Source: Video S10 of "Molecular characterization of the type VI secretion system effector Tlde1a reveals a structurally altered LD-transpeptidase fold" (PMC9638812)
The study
Tlde1a is a Salmonella Typhimurium protein effector that acts on peptidoglycan, the cell wall layer in the periplasm of Gram-negative bacteria. The authors study its structure, change single conserved residues, and test each variant in E. coli and in enzyme assays.

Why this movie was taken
It is one of ten time-lapses, each with E. coli making either wild-type Tlde1 or one point mutant. Here the cells carry plasmid pBRA SP-Tlde1 S128A (serine 128, part of the conserved catalytic motif, changed to alanine). A signal peptide directs the protein to the periplasm. Cells were grown in glucose, then spotted on an LB-agarose (1.5%) pad with 0.2% L-arabinose, which induces expression, plus streptomycin. Single grey panel, apparently phase contrast (63x Ph3 objective); no fluorescent marker is described. Imaged at 30 °C every 15 min for 17 h; printed clock is hours:minutes (00:00 to 17:00). Scale bar 5 µm. The exact E. coli strain is not stated for the microscopy.

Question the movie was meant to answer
How do cell shape, cell size, division and survival behave over time in E. coli expressing this variant?

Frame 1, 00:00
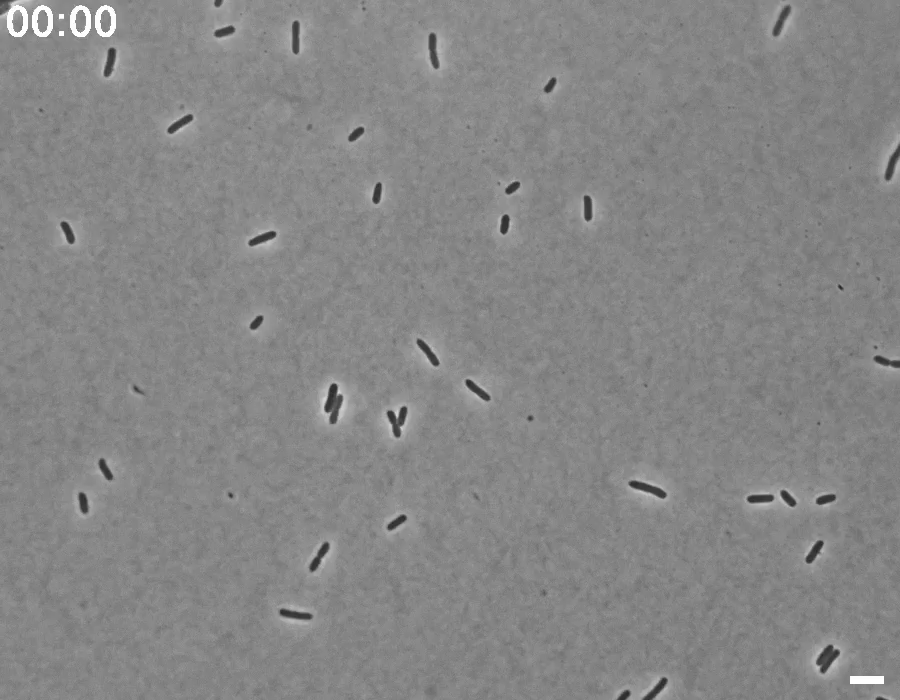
These E. coli are rods held in shape by a thin peptidoglycan mesh in the periplasm, which bears turgor while the elongation machinery inserts new wall along the sides and the divisome builds new poles at midcell. In earlier work, wild-type Tlde1 attacked the wall's tetrapeptide stems, trimming the terminal D-alanine or exchanging it for another D-amino acid. Normal crosslinks in E. coli take their donors from pentapeptides, whereas tetrapeptides are the donors for 3→3 links made by L,D-transpeptidases (PMC5089857). The toxin therefore does not directly use up the main donors; it probably leaves altered stems that weaken later crosslinking or remodelling, until cells without immunity protein swell, divide poorly and lyse. S128A alters a conserved residue of the catalytic motif, so the movie asks whether the enzyme can still do this: a dead variant should let microcolonies grow, while an active one should deform or kill cells.

At this point the cells look healthy, as expected if glucose has kept the arabinose promoter quiet and induction on the pad has only begun. They are scattered single or paired straight rods, roughly 2–6 µm long and of even width, and their phase-dark bodies indicate dense, retained cytoplasm. A few are constricted at midcell, so division was under way when they were spotted. No swollen rods or pale ghosts are evident, making this the baseline for later damage.

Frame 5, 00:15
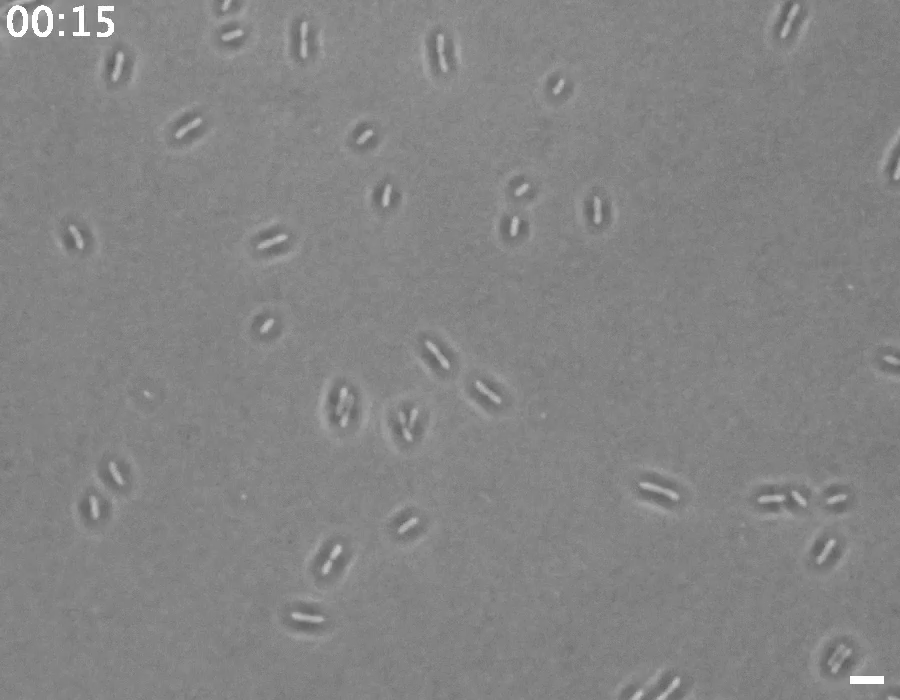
The population shows no clear biological change over these 15 minutes: each rod is still in place beside the same neighbours, with its overall shape kept, and the pair constricted at midcell still reads as two joined halves. The cells' switch from dark to bright is a focus shift rather than loss of cytoplasm, since every cell and even non-cellular specks invert together, whereas lysis would strike cells individually. Defocus also blurs the cell edges, so small gains in length or width cannot be judged here.

Little response is expected this early. The cells must take up arabinose, escape glucose repression, then make the S128A protein and export it to the periplasm. Even an active enzyme would probably need time to alter enough stems, because the existing crosslinked wall still bears turgor and damage builds as new wall is inserted. Intact rods now therefore do not tell us whether S128A has lost activity.

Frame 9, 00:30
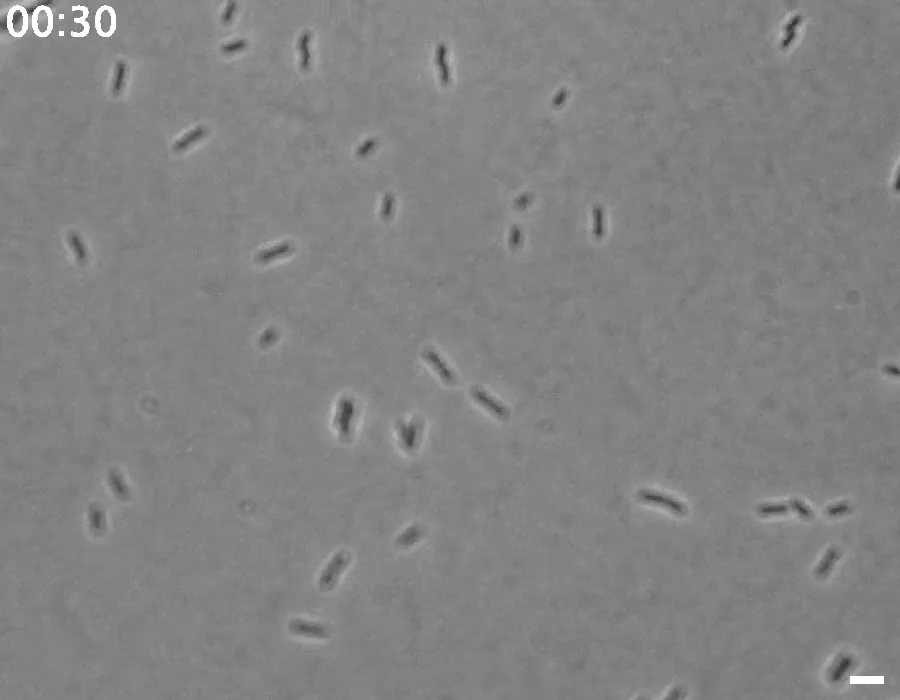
The rods are intact at 30 minutes and division is moving forward. Every cell that turned bright at 00:15 is phase-dark again beside the same neighbours, which supports the focus explanation and shows that the cells kept their dense cytoplasm. None has become a pale ghost, and none is clearly swollen into a sphere, so the existing wall still bears turgor and sets the rod shape.

Several longer rods near the top edge, straight or only faintly notched at 00:00 and already showing a midcell gap at 00:15, are now kinked or stepped there. In the rod near the upper-right corner the two halves lie offset, as when daughters lose their last connection and begin to slide past each other. The divisome is therefore completing septa in at least these cells, although blur prevents dating each separation. Elongation is probably under way, but the focus change makes small gains in length or width unreliable. S128A protein may only be starting to accumulate in the periplasm, so normal shape does not yet separate an inactive enzyme from one that has had too little time to act.

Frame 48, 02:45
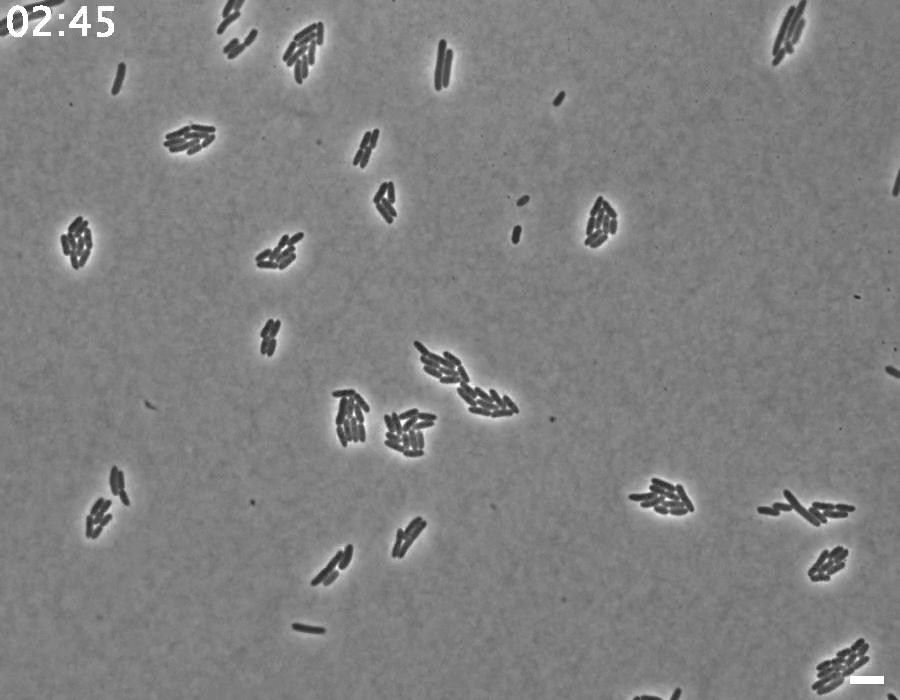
Most cells are now elongating and dividing repeatedly, so wall synthesis and septation are keeping pace with growth. Founders have become microcolonies of roughly 4–14 cells. The two neighbouring central founders, each already two cells at 00:45, reach about eight to ten cells over two hours, or roughly one doubling per hour. The notches at 00:30 were indeed division sites. Daughters then slid alongside each other, as E. coli confined under agarose commonly do, giving compact rafts of even-width rods without swelling.

Growth is uneven. Two short neighbouring cells and a few other lone rods barely change, yet stay phase-dark. Being static from the start, they may be dormant, damaged or held back by streptomycin rather than hit by the toxin. A few rods near the top edge have lengthened considerably without separating, suggesting delayed division. In one small lower colony a single daughter has turned paler than its dark sisters since about 01:45, an early sign that it is losing cytoplasmic density.

This growth does not yet tell us whether S128A is toxic. In the companion wild-type movie, cells growing on the same inducing pad are also rod-shaped at this time, and their covered area has risen about 3.5-fold since 00:45, against 3.4-fold here. The toxin evidently needs longer to show its effect.

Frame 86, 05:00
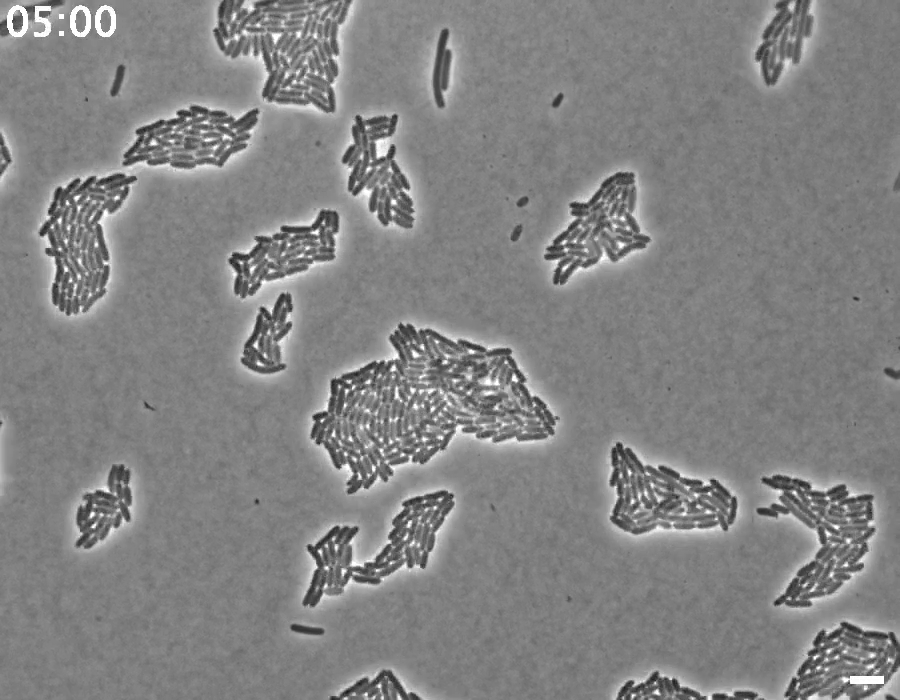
Most cells keep elongating and dividing while wild-type Tlde1 would by now be stopping them. Well-separated microcolonies gain four- to fivefold in area over 2.25 hours, about one doubling per hour. In the companion wild-type movie, rods are long, wide and fringed with pale debris by 05:00, and spread has stalled. Continued growth of even-width rods here is therefore the first good evidence that S128A toxicity is weak or absent.

The four central colonies joined in pairs and had fused into one sheet by 05:00. Their combined area rises only a little over threefold, probably because crowding lifts some cells into a second layer: overlapping dark bodies appear in the upper pair from about 04:15. In other E. coli colonies under agarose, layering often starts where two colonies collide (PMC4208374). The paler colony interiors are probably a phase-contrast effect of dense packing.

Growth and survival remain uneven. The lower-left pair of colonies gains only about 2.4-fold, and one top rod reaches about 11 µm without obvious separation. Scattered cells lose density: one of the two static short cells pales and shrinks slightly, the rod cut by the right edge turns grey, cells on one side of the upper-right cluster fade, and the pale daughter in the small lower colony becomes a ghost. Dark neighbours in the same focus make real loss of cytoplasm likely, so a few cells are probably dying.

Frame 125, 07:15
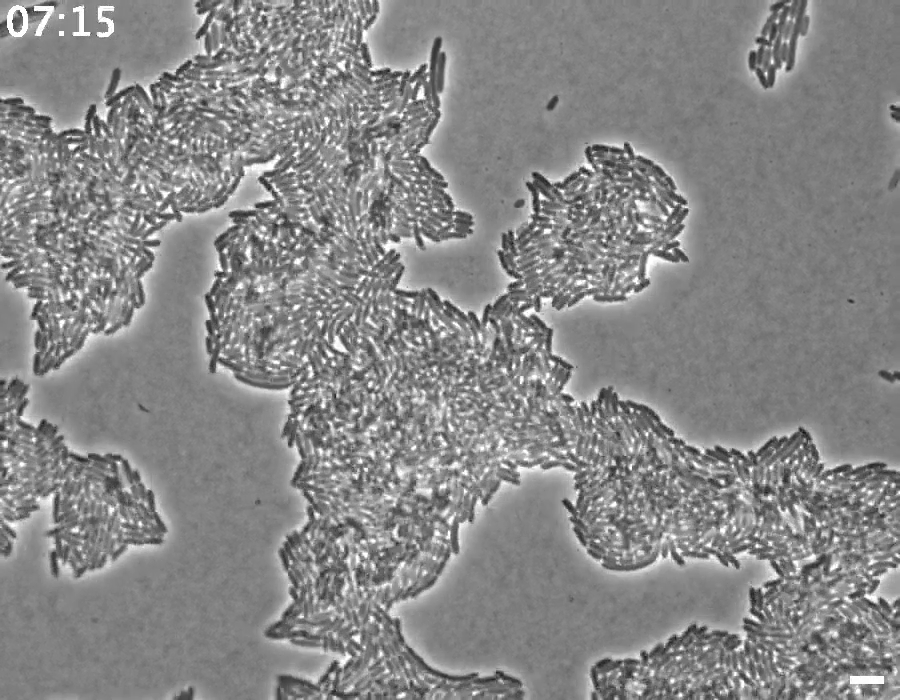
The E. coli are still growing and dividing after more than seven hours on arabinose, but they now spread more slowly. The colony right of centre gains about threefold in area since 05:00 and has just touched the main sheet; the lower-left colony, which meets another from the left edge, also gains about threefold. Total covered area rises about 2.6-fold, against 3.7-fold in the previous interval. Area no longer measures growth well, because colonies collide and dark, overlapping cells in many interiors suggest that compression is forcing growth into a second layer. Rods at the readable edges keep even width without swelling, while companion cells making wild-type Tlde1 have stopped spreading and many are bloated or pale. This further favours weak or absent S128A toxicity, though overlap could hide scattered lysis.

The lower-left colony's recovery suggests that its earlier slowness was delayed growth rather than lasting harm. By contrast, the upper-right cluster stops expanding soon after 05:00, and several of its cells are now grey beside dark ones. The top 11 µm rod does not lengthen further before the sheet reaches it. The two short static cells keep shrinking, and the paler one is overrun around 07:00. Arrest followed by loss of density suggests that some of these cells are dying. Expression burden, uneven streptomycin tolerance or residual toxicity could explain it; healthy rods alongside argue against a general wall failure.

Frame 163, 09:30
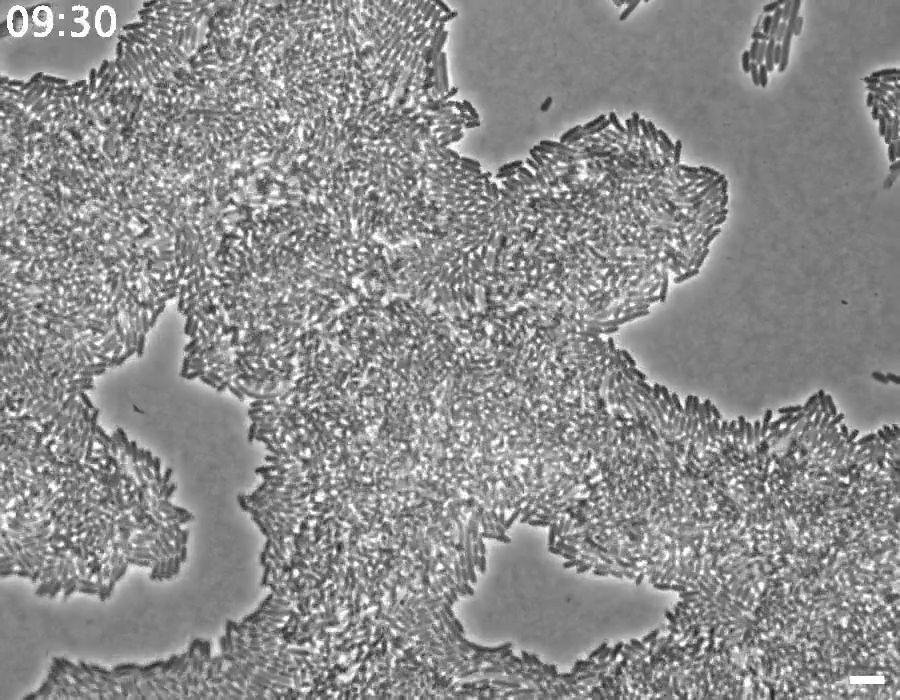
The E. coli are still growing and pushing together, but their lateral spread has slowed. The colony right of centre broadens its first contact into full fusion with the main sheet, and its free front moves only about 4–7 µm. The sheet zips up narrow clefts and closes a trapped pocket between 08:45 and 09:30. Some new mass is probably going into stacked layers; around 09:00 the interior stays sharp while the rim blurs, consistent with interior cells lying at a different height. Crowded cells may also be running short of nutrients or oxygen, but in other E. coli colonies mechanical pressure rather than nutrients limits radial spread and turns interior cells upright (PMC6411370). Spread also slows as the companion C131A sheet, which lacks the catalytic cysteine, fills its field, so slowing alone is not evidence of toxicity.

Rim rods remain phase-dark and even in width without swelling, which continues to favour weak or absent S128A toxicity. Interior cells look like short specks, perhaps upright, tilted or overlapping, so their true length and any scattered lysis are unreadable. The upper-right cluster does not grow. Some of its cells are dark, several are grey, and from about 08:15 one on its left side is only a pale outline, probably a lysed cell. A lone short cell nearer the centre stays static but dark.

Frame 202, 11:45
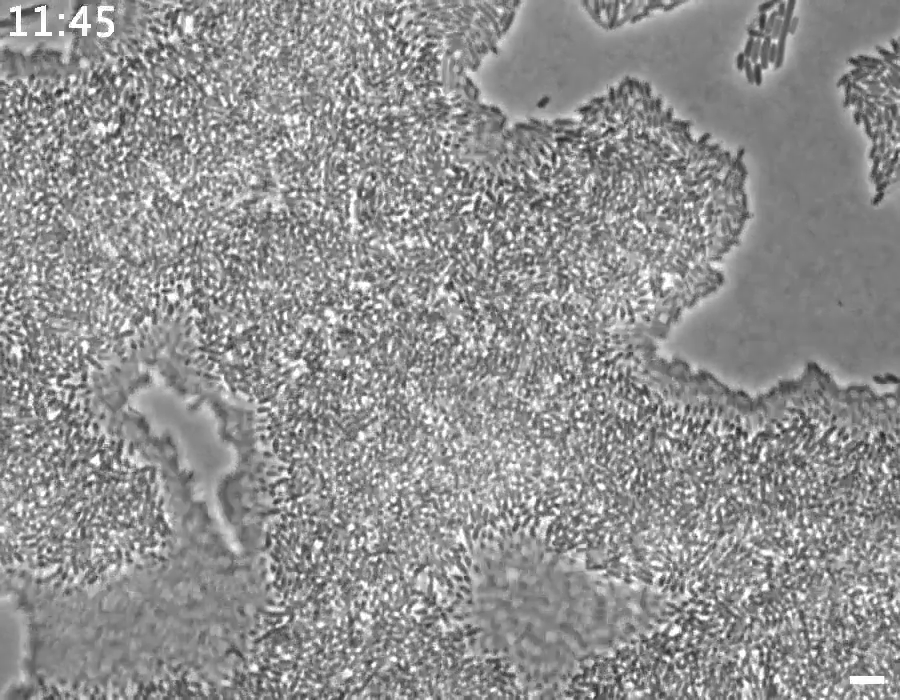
The E. coli are still adding enough mass to push into the remaining open spaces after nearly 12 hours on arabinose. Opposing fronts close the trapped pocket between 11:15 and 11:45 and shrink the left channel to a slit, while the outer right front gains only about 3–4 µm. Growth and division probably continue in the crowd, with cells filling space by pushing and piling up. The slower outer advance could reflect nutrient or oxygen limits, or cells going into upper layers.

The smooth grey patches are probably not lysed cells: they held sharp rods at 11:15 and lost detail together, and they roughly retrace the open spaces of 09:30. Newly arrived cells there probably form a thinner layer, now out of focus beside the stacked older sheet, which supports the layering idea.

Readable rim rods stay dark and unswollen, again favouring weak or absent S128A toxicity. The colony at the far right edge expands too, and the lone short cell stays static but dark. The upper-right cluster remains arrested and keeps deteriorating: more of its cells are grey or ragged among a few dark rods, which fits gradual death of individual cells rather than simple dormancy.

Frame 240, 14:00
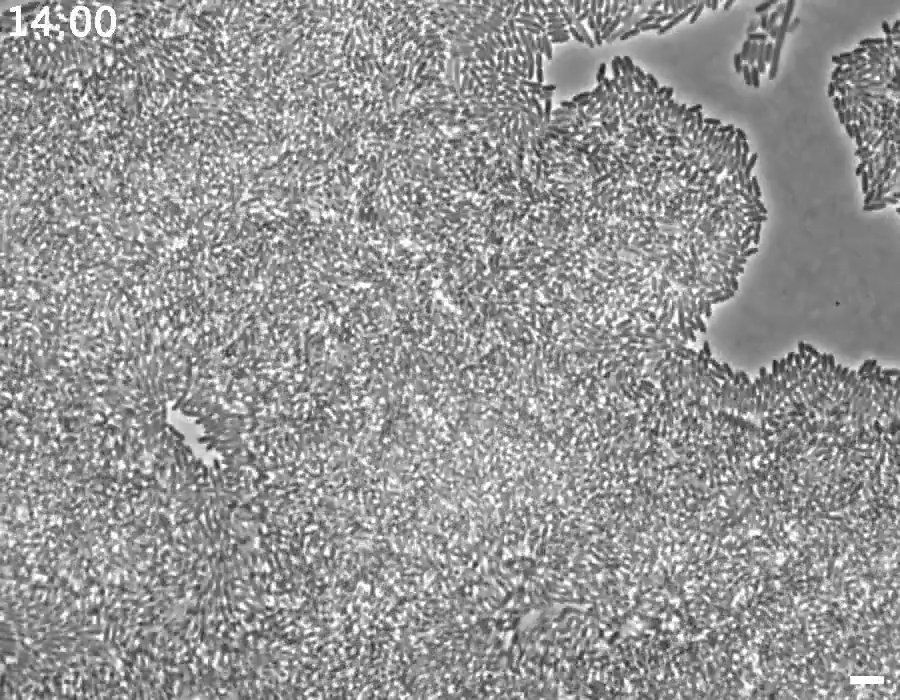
The E. coli are still growing and pushing after 14 hours on arabinose, but they gain ground slowly. Opposing fronts shorten the left channel from roughly 27 to 11 µm, and the neighbouring gap at the left edge closes around 13:00. The outer right front creeps only about 2–3 µm, again consistent with crowding, nutrient or oxygen limits, or growth into upper layers. The top colony joins the main sheet, whose front reaches the lone short cell around 13:00–13:30, after which it can no longer be told apart.

The smooth patches of 11:45 were indeed intact cells: they resolve into packed rods by 12:00, ruling out mass lysis there. A small smooth spot remains where the lower pocket closed, and its cells cannot be read.

Rim rods stay phase-dark and even in width, many pointing outward, so their walls still bear turgor; this further favours weak or absent S128A toxicity. The far-right colony expands slightly. The upper-right cluster stays arrested, with pale, broken-looking remains on its upper side next to rods that are still dark, so at least some of its cells have probably lysed.

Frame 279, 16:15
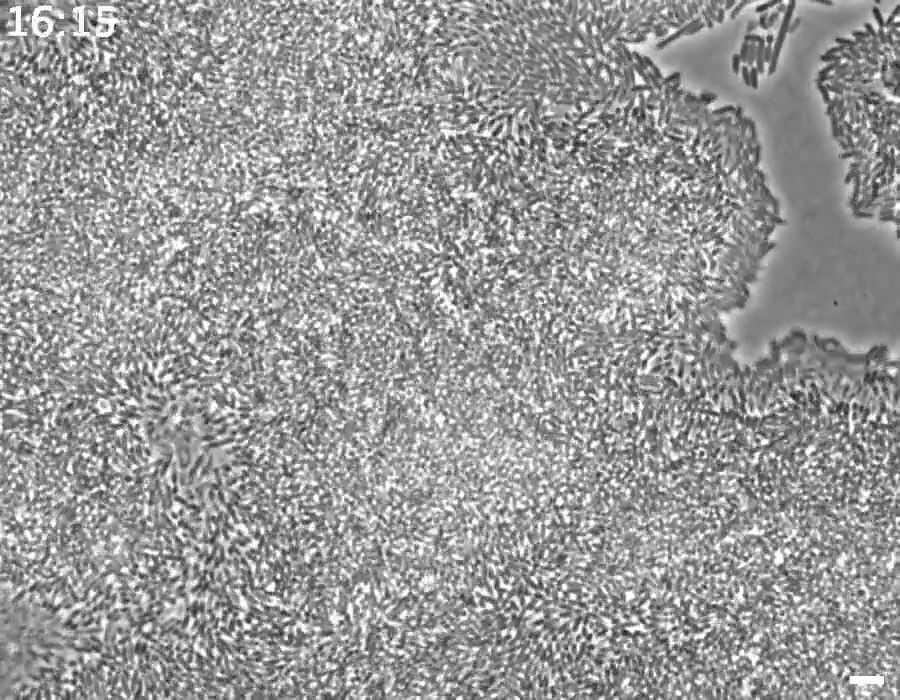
The E. coli are still growing and pushing after 16 hours on arabinose, mostly by filling enclosed gaps. Rods on opposing sides narrow the left channel until it closes around 15:30–15:45, and the notch between the top colony and the main sheet fills by about 15:00. The outer fronts gain only about 2 µm, much as before, so crowding, nutrient or oxygen limits and growth into upper layers still fit better than late toxicity. The far-right colony also creeps outward. The upper-right cluster stays arrested, a mix of dark rods, grey rods and pale remains.

The rim cells look pale and smeared now, but the same rim blurred at 14:45–15:00 and returned as sharp, dark, even-width rods by 15:30, so this is focus, not lysis. The cluster is different, because its pale cells lie beside sharp dark ones. The unreadable spot noted at 14:00 also resolves into packed rods by 14:15. A smooth patch in the lower-left corner is probably out-of-focus cells, though damage there cannot be excluded.

Continued rod-shaped growth this late further favours weak or absent S128A toxicity, provided the protein is made and exported.

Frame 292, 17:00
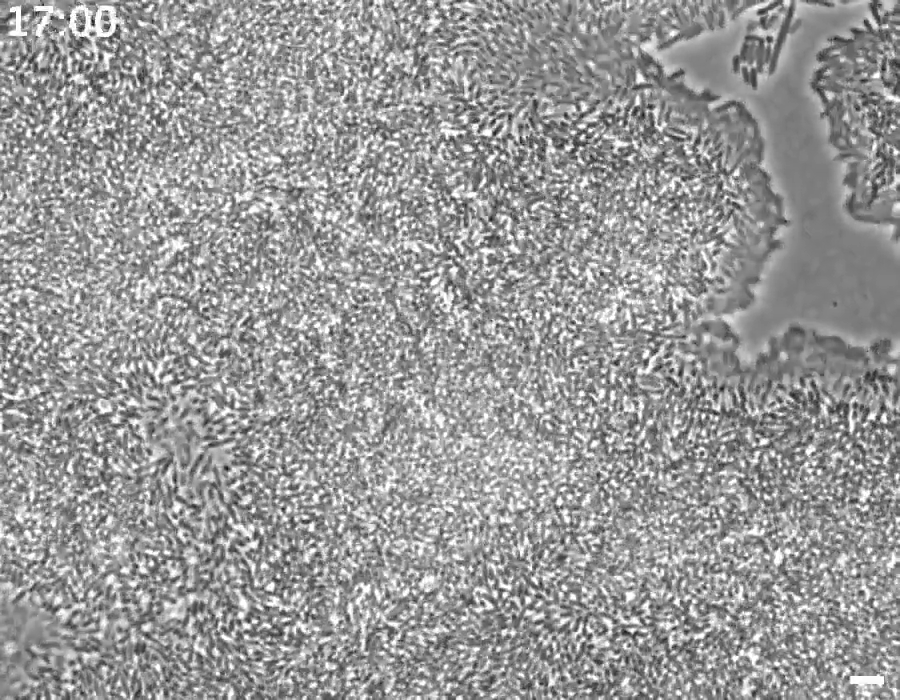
The E. coli population barely changes in these last 45 minutes. The open front moves by about 1 µm or less, continuing the slow creep of a crowded sheet. The rim rods stood out as dark, even-width cells at 16:30, so their pale look at 16:15 was focus. They smear again from 16:45 while rods just inside sharpen, as expected if the rim lies lower than the stacked interior. The lower-left patch also shows more rod texture at 16:30, making lysis there less likely. The upper-right cluster ends arrested, with only some cells still dark.

Over 17 hours, most founders grew and divided into a sheet covering about 93% of the field, without visible swelling or widespread lysis, so S128A did not stop wall synthesis or septation. In the companion wild-type movie, cells on the same kind of pad stop spreading at about a third of the field from 05:00, bloat into huge bodies and collapse into ghosts. Cells making C131A, which lacks the catalytic cysteine, instead fill their field as these do. S128A thus behaves like the cysteine mutant. Loss of the serine probably impairs chemistry at the catalytic site, perhaps by mispositioning the reactive residue, but attributing growth to lost activity still needs the enzyme assays and a check of protein level and export.

